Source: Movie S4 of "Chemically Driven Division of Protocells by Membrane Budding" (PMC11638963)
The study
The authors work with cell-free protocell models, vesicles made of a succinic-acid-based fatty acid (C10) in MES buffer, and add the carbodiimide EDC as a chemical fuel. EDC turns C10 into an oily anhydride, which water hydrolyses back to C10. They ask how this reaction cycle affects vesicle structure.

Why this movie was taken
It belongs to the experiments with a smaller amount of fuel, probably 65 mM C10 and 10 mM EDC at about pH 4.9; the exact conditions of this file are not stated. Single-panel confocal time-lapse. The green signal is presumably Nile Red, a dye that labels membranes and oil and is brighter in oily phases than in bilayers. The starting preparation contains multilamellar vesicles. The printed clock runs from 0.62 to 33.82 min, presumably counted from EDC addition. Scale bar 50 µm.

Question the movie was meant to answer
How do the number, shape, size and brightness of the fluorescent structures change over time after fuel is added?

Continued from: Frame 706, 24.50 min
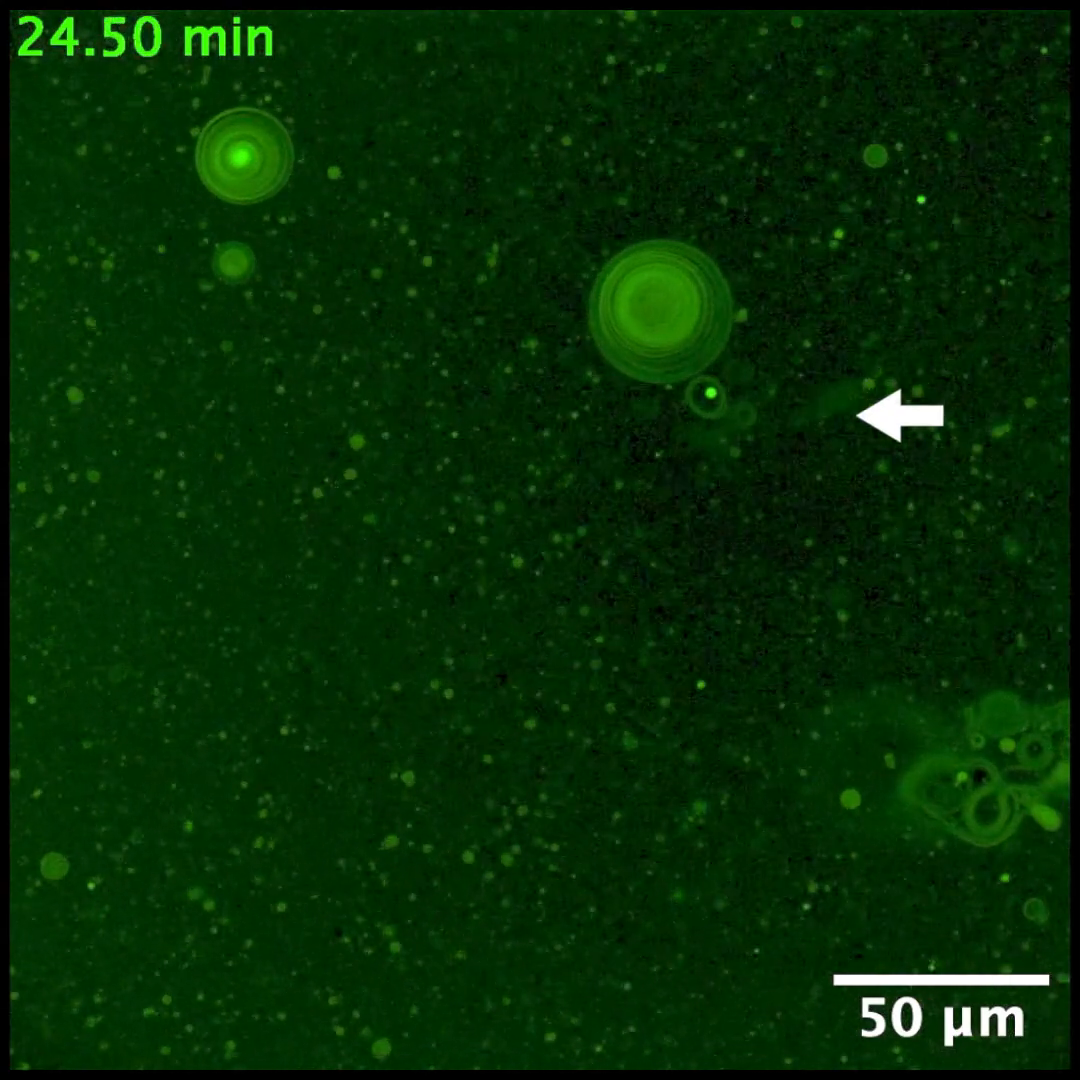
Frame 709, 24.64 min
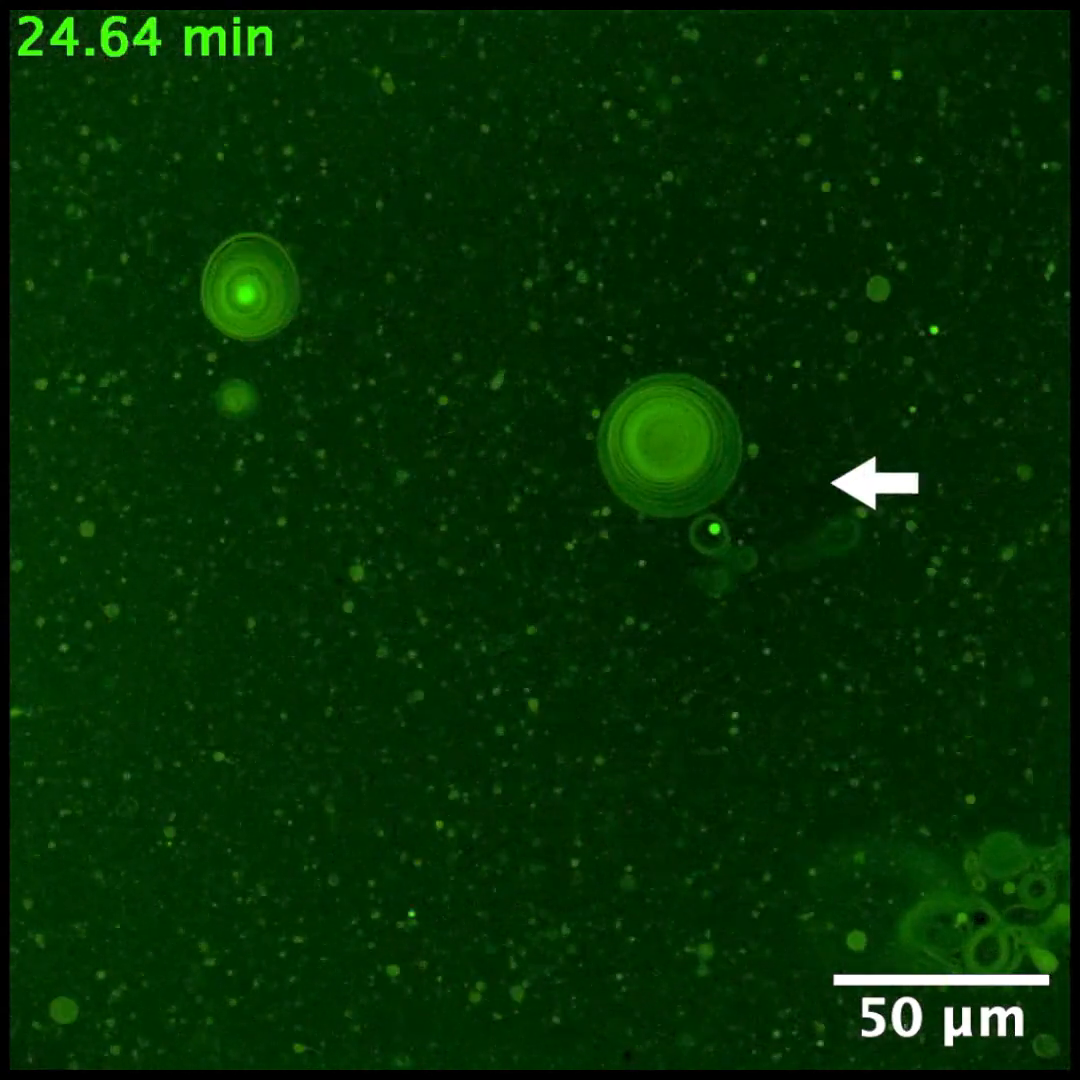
The protocell's peeled outer bilayers are still there, and the tail probably faded because it had tilted out of focus, not because it dissolved or was shed. After almost disappearing at 24.60 min, the tube's end is back by 24.64 min as a faint, rounded outline about 48 µm from the vesicle's centre. The finger and small ring beside the near ring also sharpen. Four seconds is too short for regenerated C10 to plausibly build such a tube. Whether fine membrane still bridges the dim gap between tail and cluster cannot be seen.

The near ring stays about 23 µm from the core with its bright droplet in the same position, and the inner stack is unchanged.

Both multilamellar vesicles, the free droplets and the folded membrane all shift roughly 30 µm together, probably through stage movement. This neither confirms nor rules out anchoring of the folded membrane. The smaller vesicle's slightly oval outline is probably distortion from movement during scanning, not membrane deformation.

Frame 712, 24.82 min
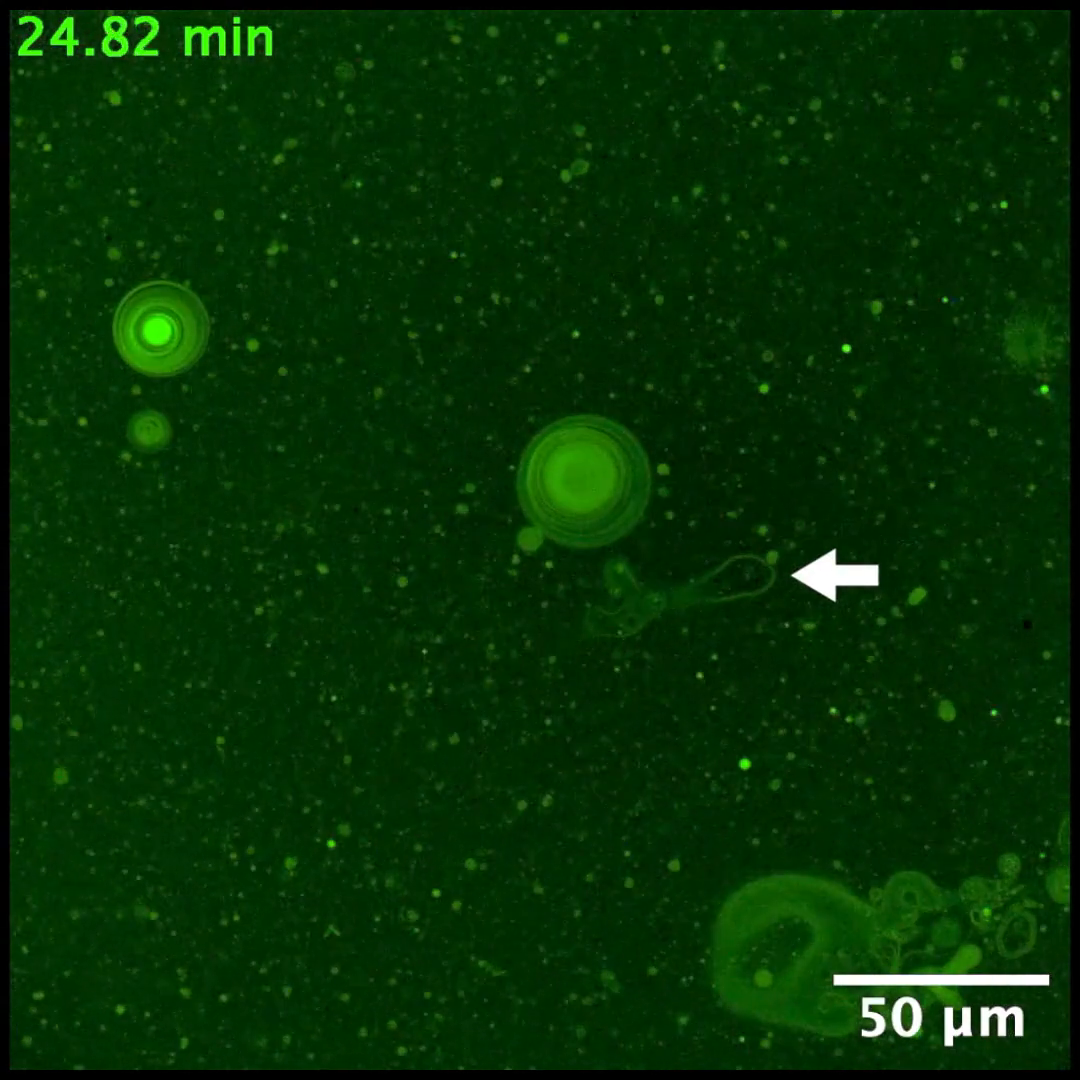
The protocell's peeled bilayer is still a hollow tube, and its membrane now visibly continues into the cluster. The tube dims again at 24.72 min, then by 24.82 min sharpens into a thin-walled bulb about 10 µm wide. Its tapering neck fills most of the dim gap I could not resolve before. The tip stays about 49 µm from the vesicle's centre, so the tube came into focus rather than grew. A small body keeps its place beside the tip, perhaps adhering to it.

Over the same seconds, the near ring becomes a hazy blob and its bright droplet vanishes, the vesicle's apparent width falls from 33 to about 30 µm, and a thick-walled fold about 35–40 µm across sharpens within the folded membrane. A changed focal depth explains all of these better than dissolution, shrinkage or membrane assembly in 11 seconds. Ring and tube therefore probably lie at different depths. The droplet now touching the vesicle's flank probably also came into focus. Whether the cluster still connects to the vesicle remains unresolved.

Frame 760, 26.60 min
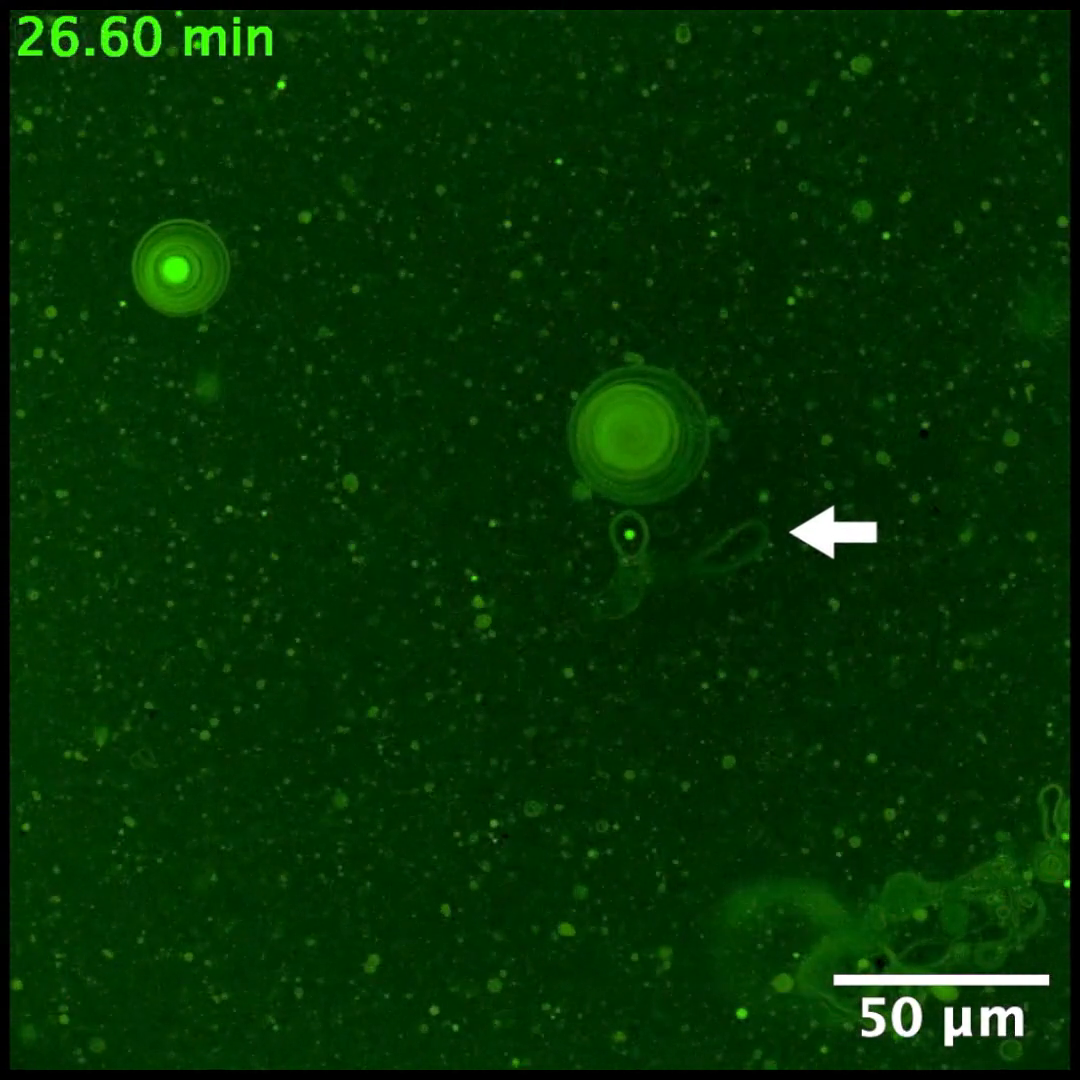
The protocell's peeled bilayers remain intact and continuous with one another. At 24.96 min the tube is sharp along its whole length of about 30 µm, and it joins the cluster at a compact bright droplet. At 26.52 min the same droplet marks the point where tube, cluster and the near loop's narrow end meet. Between these moments the tube blurs to a faint outline, so it was out of focus rather than lost or shortened. Its tip now lies nearer the core, about 37–40 µm instead of 49, probably because the tail has swung or folded.

From 25.08 min the near ring is sharp again and swings steadily by about 23° around the vesicle, while its centre stays roughly 23 µm from the core. It also changes from round to pear-shaped, narrowing toward the cluster, as expected of low-tension membrane drawn toward a neck. Whether membrane or mere adhesion holds it to the large vesicle is unresolved; no separation is seen.

The near ring's own bright droplet shifts around inside the sharp rim but never leaves it. Rim and droplet being in focus together favours a compact body trapped in the lumen, possibly residual anhydride, wandering by Brownian motion.

The folded membrane stays put while both multilamellar vesicles drift about 15 µm, which strengthens the case for anchoring. Its thick fold fades by defocus.

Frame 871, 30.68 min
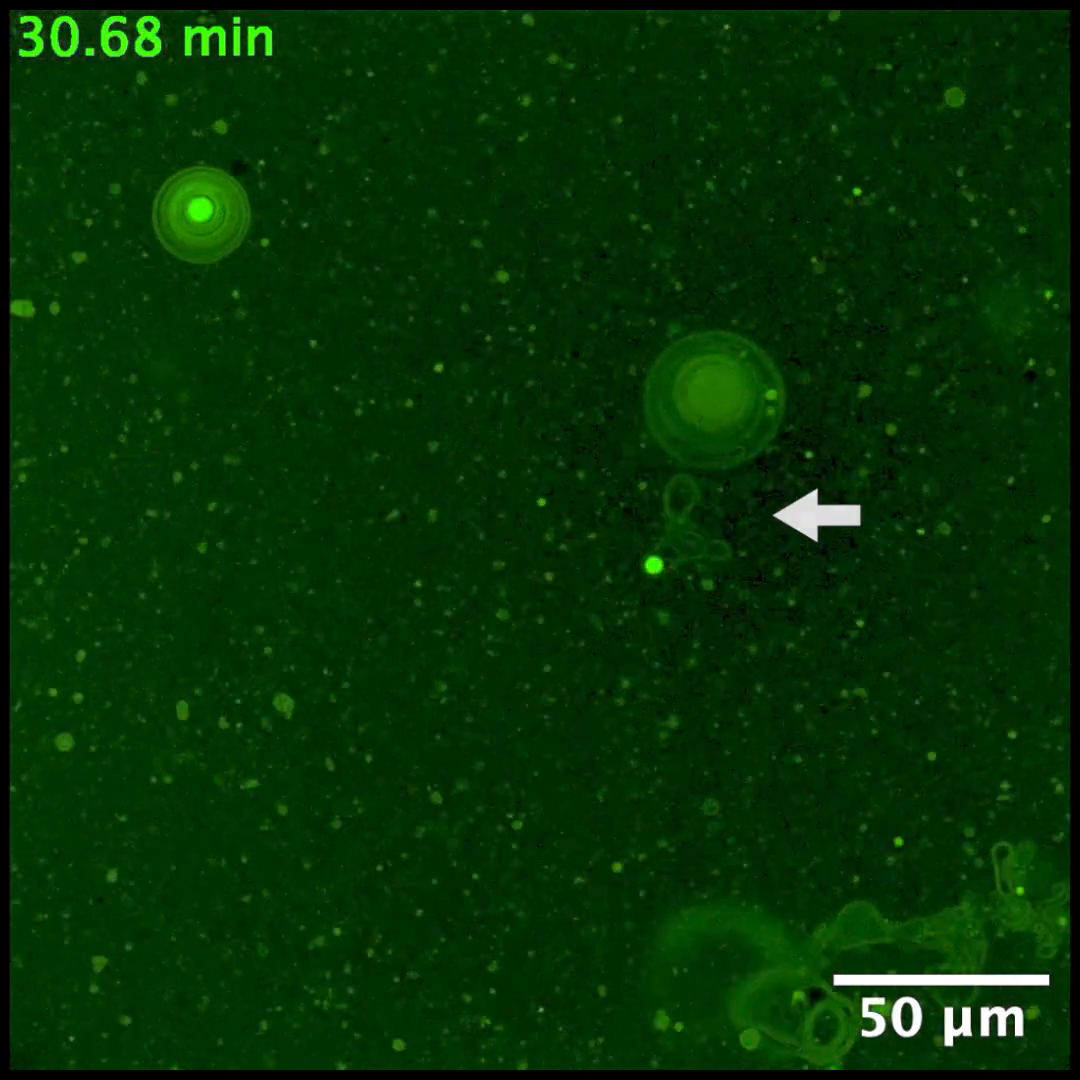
The protocell's peeled tail proves to be one connected hollow membrane before parts of it leave the section. At 26.74 min it lies in focus from end to end: a tube about 32 µm long runs to a bright droplet at the junction, and a second arm of about 24 µm continues to another bright droplet, 4–5 µm wide, at its far end. Both droplets stay in the same places relative to the tail whenever they are in focus. They are probably adhering or trapped anhydride, or compact vesicles, and not a sign of renewed oil production.

The tube then shows only a round to oval outline 8–10 µm wide from about 27.5 min, with a dim gap toward the junction, and is gone from view by 30 min. It could have pinched off or been seen end-on; no neck is seen to break. The near loop elongates, then rounds, still about 24 µm from the core.

The bright inner stack appears to narrow from about 21–24 to 16–17 µm, but it returns to about 24 µm at 30.56 min and narrows again seconds later, with the outer membrane varying too. That points to changing depth, not to water loosening the stack. Small closed pockets and a few compact bright bodies lie between the outer membrane and the stack on one flank, so the outer zone holds loose membrane of its own. The folded membrane again stays put, supporting anchoring.

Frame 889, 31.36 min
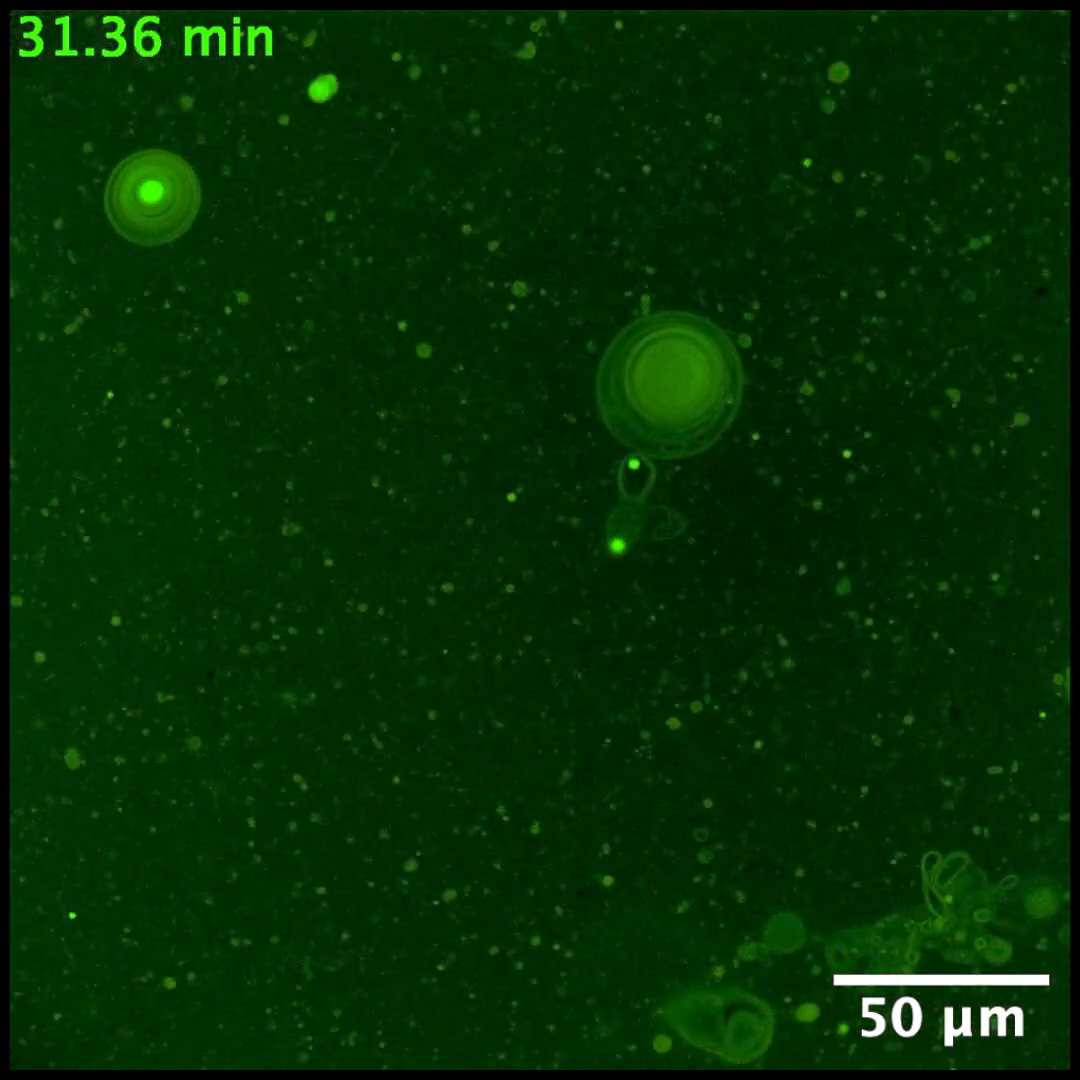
The multilamellar protocell is structurally steady. Its inner stack, about 19 µm wide at the start, looks 24 µm wide or more within six seconds, narrows by 31.08 min, then widens again. Water could hardly enter and leave between bilayers that fast, and the outer membrane also varies slightly, between about 33 and 36 µm. These reversals point to changing focal depth rather than to swelling or loosening of the stack.

The peeled bilayers remain associated with the protocell. The near loop's centre stays about 23 µm from the core, and the tail droplet about 40 µm away, as everything drifts together. The loop's small droplet is often clearest when the tail droplet is dim, and both show at 31.36 min, so the two probably lie at somewhat different depths and are neither forming nor dissolving. The loop narrows toward the hazy cluster, as flexible membrane joined by a neck would, but adhesion remains possible and no pinching is visible.

A projection about 4 µm long on the vesicle's opposite side may be a membrane tubule or an adhering small vesicle.

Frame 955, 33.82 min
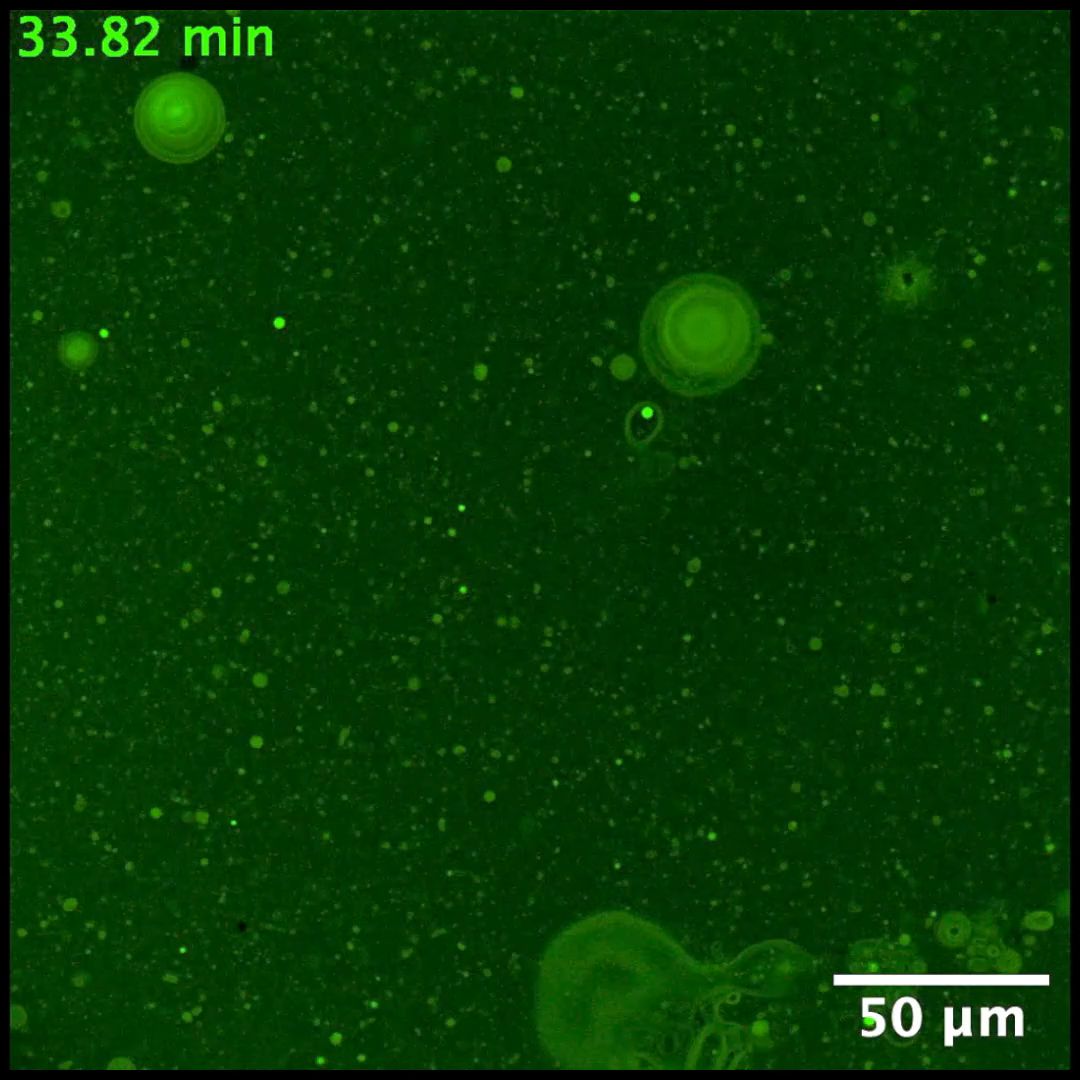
The multilamellar protocell ends the recording with its layered body intact and its peeled bilayer still beside it. The near loop shrinks to a hazy ring by 33.02 min, then returns as a sharp oval with its bright droplet, about 24 µm from the core. It is probably flexible membrane held by a link or adhesion. The tail droplet keeps pace until about 32.7 min, then disappears and does not return. Detachment, depth change or hydrolysis could explain that.

The folded membrane shows a smooth bulb about 36 µm wide, narrowing to a neck, by 33.82 min. In the last few seconds the large vesicle's apparent width drops from about 34 to below 30 µm, the smaller one's bright core fades and more fine specks appear. A shifted focal plane explains all this better than swelling, shrinkage or oil loss.

Bright oil-like bodies remain sparse, consistent with largely spent fuel, while bilayers persist. Dim small bodies were already about two to three times as common as near 14.5 min before this last focal shift, as they would be if recovered C10 keeps reassembling into vesicles, though settling could also gather them here. Release of daughter vesicles remains unproven.

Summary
EDC turns the C10 amphiphile into an oily anhydride that cannot form bilayers alone, and water returns it to C10, so the oil should be temporary while most membrane persists. By 0.62 min the suspension already holds bright, filled, oil-like bodies among fine specks. They are most conspicuous near 1.1–1.3 min, drop sharply during a field shift and focus change at 1.4–1.6 min, then decline gradually from 2.4 to 6 min and beyond, probably as hydrolysis overtakes production. A multilamellar vesicle about 32–35 µm wide, in full view from about 1.1 min, keeps its nested layers throughout.

From 6.6 min a hollow vesicle 8–9 µm wide, with a mobile bright body inside, accompanies it. From 13 to 14.5 min its outer layers taper into a teardrop joined to thin-walled loops, while its inner rings stay round. By 17.5 min a tail about 60 µm long ends in a hollow tube. The tail then bends, folds and passes in and out of focus, but at 26.74 min it is still one connected, two-armed membrane. The tube leaves view by 30 min, and by 33.82 min only one loop is clearly visible beside the vesicle. Regenerated C10 adding area to the outer bilayers is a plausible cause, but flow or adhesion could contribute.

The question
The movie answers partly. Number and brightness: bright spots fall from about 900 at 1.20 min to 310 at 2.42 min, 110 at 6.00 min and mostly 30–100 after 10 min; the first drop is partly a change of region and depth. Dim small bodies also fall, reach a minimum near 12–14.5 min, then roughly double to triple by 20–25 min and stay common. The population thus passes from few dim and many bright to many dim and few bright bodies, consistent with oil giving way to small vesicles, although settling and focus may contribute. Size: the remaining bright bodies are mostly smaller by 6.00 min. Large vesicles show no convincing growth or shrinkage, since apparent widths follow focus. Shape: one multilamellar vesicle changes from round to teardrop (14.52 min), then carries loops and a tube (17.46, 24.96, 26.74 min), while others stay round. There is no pre-fuel frame or unfuelled control, so neither oil kinetics nor causation by fuel is established. Separation of a daughter vesicle is not shown.

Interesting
1. Only the outer layers deform, and only in some protocells. Regenerated C10 may enter outer bilayers faster than it crosses the stack. Confidence is moderate for the pattern and low for the cause. Test: repeat without EDC and without flow, taking z-stacks, and add C10 directly.

2. A compact bright body is seen inside the hollow vesicle at 6.6–9.1 min and inside the similar near loop from about 18.1 to 33.82 min. Two more mark the tail's junction (about 17.2–30 min) and its far arm (19.7–32.7 min), long after most oil-like bodies are gone. Anhydride packed in a body may be sheltered: other EDC-fuelled anhydride colloids slow their own hydrolysis by excluding water (PMC5520059). A compact vesicle is the alternative. Confidence in retention is good for the loop from 18 min and moderate that ring and loop are the same vesicle; identity is unknown. Test: Raman or spectral Nile Red imaging, with anhydride droplets as a reference.

3. Dim small bodies rebound after about 14.5 min while bright ones do not, and another fuelled movie of the same study shows a similar late rise. Hydrolysed oil may restock the suspension with vesicles. Confidence is moderate for the rise and low for the cause. Test: follow counts in z-stacks with and without fuel, alongside chemical measurement of the anhydride.

